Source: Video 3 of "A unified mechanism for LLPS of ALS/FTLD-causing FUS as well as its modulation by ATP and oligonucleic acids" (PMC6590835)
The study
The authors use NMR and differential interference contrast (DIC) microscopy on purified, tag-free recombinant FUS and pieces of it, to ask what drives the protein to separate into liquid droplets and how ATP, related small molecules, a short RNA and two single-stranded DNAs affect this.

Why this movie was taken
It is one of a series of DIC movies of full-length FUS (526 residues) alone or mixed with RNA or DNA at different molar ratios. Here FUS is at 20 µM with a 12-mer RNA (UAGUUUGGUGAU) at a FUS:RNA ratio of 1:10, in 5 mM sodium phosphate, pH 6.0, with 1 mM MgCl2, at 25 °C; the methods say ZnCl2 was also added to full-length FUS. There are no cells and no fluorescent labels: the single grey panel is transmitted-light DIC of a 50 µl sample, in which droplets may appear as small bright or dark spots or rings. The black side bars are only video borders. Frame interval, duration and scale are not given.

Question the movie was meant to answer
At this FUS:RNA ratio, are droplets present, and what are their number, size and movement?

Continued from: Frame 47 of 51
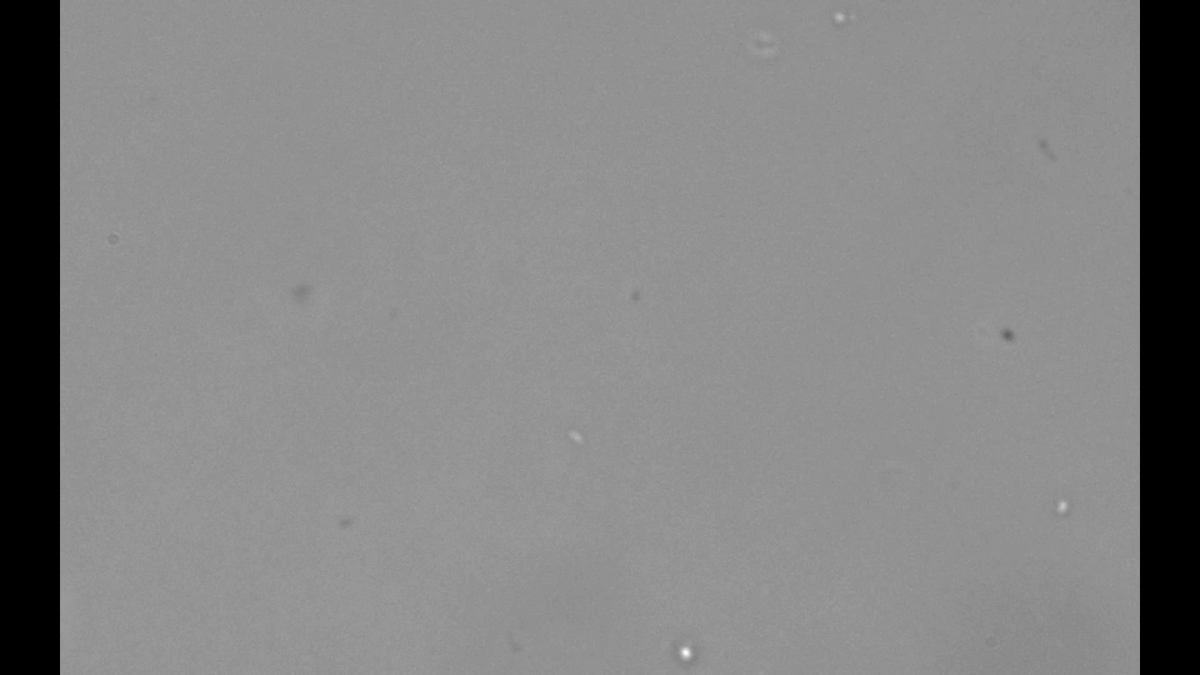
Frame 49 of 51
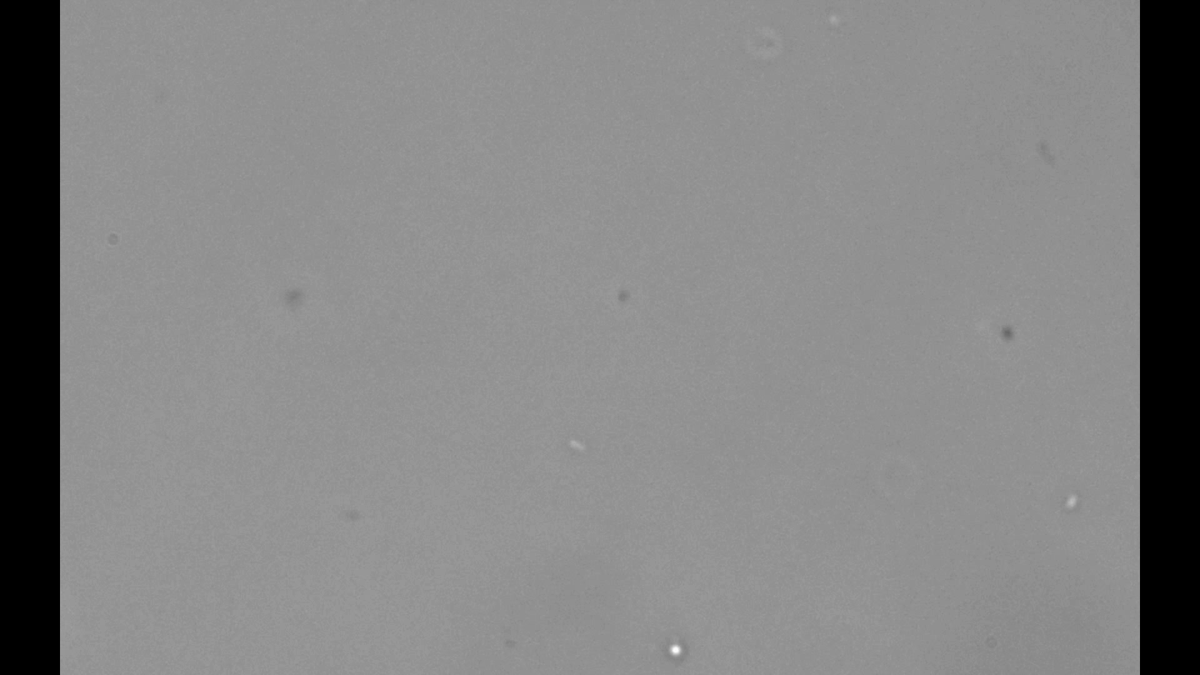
FUS remains dispersed, with no droplet growing or fusing. The particles have moved almost onto their opening positions, so this image probably belongs just before the first frame of the movie and not late in the experiment; it cannot show how the RNA-rich mixture ages.

The central particle keeps its oblique tilt and looks longer and more clearly rod-like as it steps downward. Keeping a rod shape between two successive views fits a solid better than a liquid droplet. The bright right-hand particle becomes more clearly elongated and oblique, again consistent with tumbling. The small dark spot above the centre persists and moves left without clear enlargement, as a particle already in suspension would.

The bright top particle and the kinked upper-right one dim, and the faint speck beside the diffuse left patch is nearly lost, more probably through movement in depth than dissolution. The brightest particle moves left while the lower-left one moves right, and both fixed rings stay put, so the steps are independent and diffusive, although longer than usual. The brightest particle looks compact and is still unidentified.

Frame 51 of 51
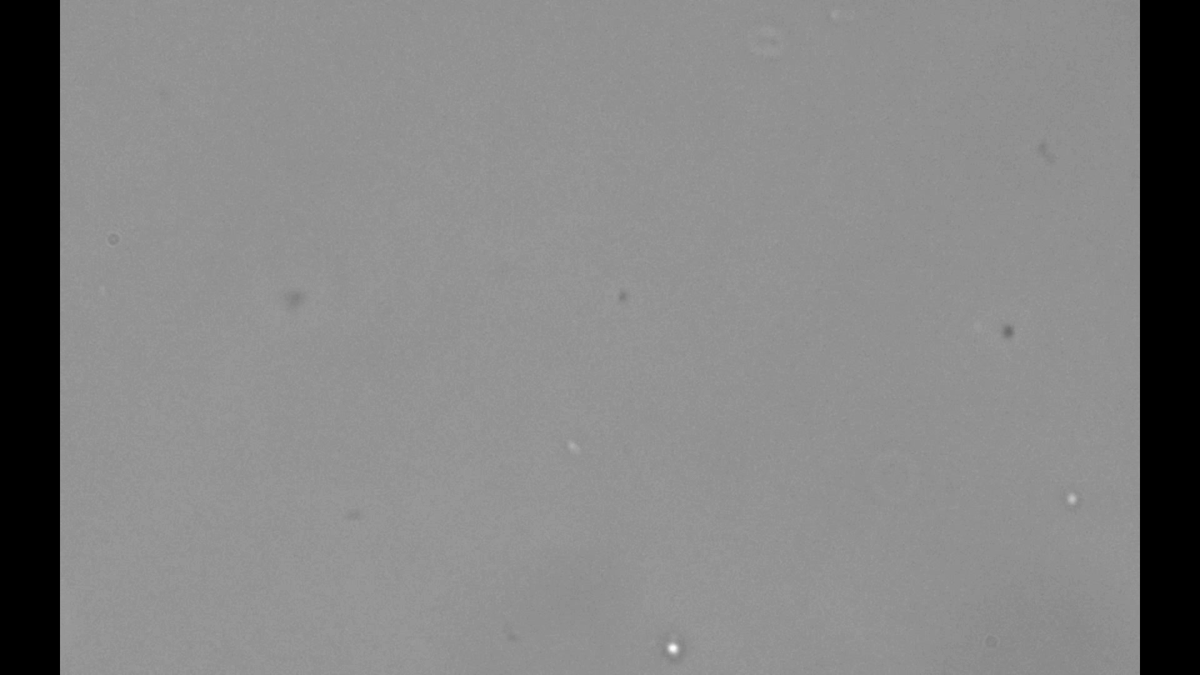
FUS is dispersed here exactly as in the opening view, because this frame shows that same moment again: every particle is back in its first position with its first shape, which independent diffusion and tumbling could not produce. The loop is now plain, so the rod's shortening, the fading top particle and the compact right-hand one simply lead back into the opening view. This is not an end state of the mixture.

For the movie's question, this mixture has no clearly identifiable droplets, although the brightest particle remains unresolved. The companion movies make the contrast: FUS alone shows round droplets in modest number, including larger discs than anything here, and FUS with twofold RNA fills the field with hundreds of round droplets. Going from twofold to tenfold RNA therefore goes with loss of droplets, as expected if excess 12-mer occupies the RNA-binding and arginine-rich sites. The movies cannot show that binding, exclude submicroscopic clusters, or tell dissolution from prevention, since each shows a single mixture.

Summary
FUS forms droplets when its tyrosine-rich and arginine-rich regions stick to one another. In other work a little nucleic acid promotes this, while an excess occupies the arginines, changes the charge balance and dissolves droplets (PMC11346406, PMC13749372). Here, with tenfold 12-mer, FUS was already dispersed in frame 1 and I saw no nucleation, sustained growth or fusion afterwards. About a dozen sparse particles diffused, turned and changed depth. The central rod turned through upright (frames 1–6), became compact (12–18), a rod again (20–28), a faint disc (30–44), then a short upright spot (45), as a particle tilting and crossing focus would. A top particle brightened from a faint spot (after frame 8), and a speck left of centre sharpened and then vanished (42–45); both are better explained by focus than by condensation and dissolution. The dark right-hand particle reversed tilt between frames 34 and 45.

The usable sequence is frames 1–45. Between frames 46 and 47 nearly all particles jump at once, frames 47–50 probably precede frame 1, and frame 51 repeats frame 1, so the recording loops. Most images are shown twice, leaving 26 distinct ones including that repeat, and real elapsed time is unknown.

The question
The movie answers partly. At FUS:RNA 1:10, no objects are clearly identifiable as droplets. By the same count, this field holds 10–13 objects, against 16–24 for FUS alone and about 290–330 at 1:2. In FUS alone the dark objects are mostly round and include larger discs; here they are smaller and more irregular. Droplet number is therefore about zero among resolvable objects, with the brightest particle unresolved. Loss of droplets thus goes with the rise from twofold to tenfold RNA, although each condition is one field and FUS alone is itself sparse. Droplet size and movement cannot be given: there is no scale or interval, and the particles' independent Brownian steps may belong to solids. Submicroscopic FUS-RNA clusters remain possible, and whether RNA dissolved droplets or prevented them needs one sample followed while RNA is added.

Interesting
1. Several particles are non-spherical and seem to tumble (central rod, frames 1–28; bright right-hand particle, frames 1–45). They could be solid FUS aggregates that RNA does not dissolve, or contaminants. I am fairly confident they are not simple liquid droplets, but unsure of their composition. Test: filtered buffer and RNA-only controls, labelled FUS and RNA, and an amyloid dye.

2. The brightest particle looks compact in frame 1, slightly elongated around frames 8–20, compact again by 22–24 and elongated once more around 28–40, always along nearly the same axis. A turning solid should vary its tilt and the spot is overexposed, so focus or DIC optics may cause this; a doublet or residual droplet remains possible. Confidence is low. Test: z-stacks at lower exposure, with photobleaching recovery of labelled FUS.

3. No sustained growth appears around existing particles, so FUS may be below its saturation concentration in this mixture, perhaps held in small RNA complexes. This is plausible but untested, and the particles may be poor seeds. Test: light scattering for clusters, RNase to see whether droplets return, and adding preformed FUS droplets to see whether they shrink.

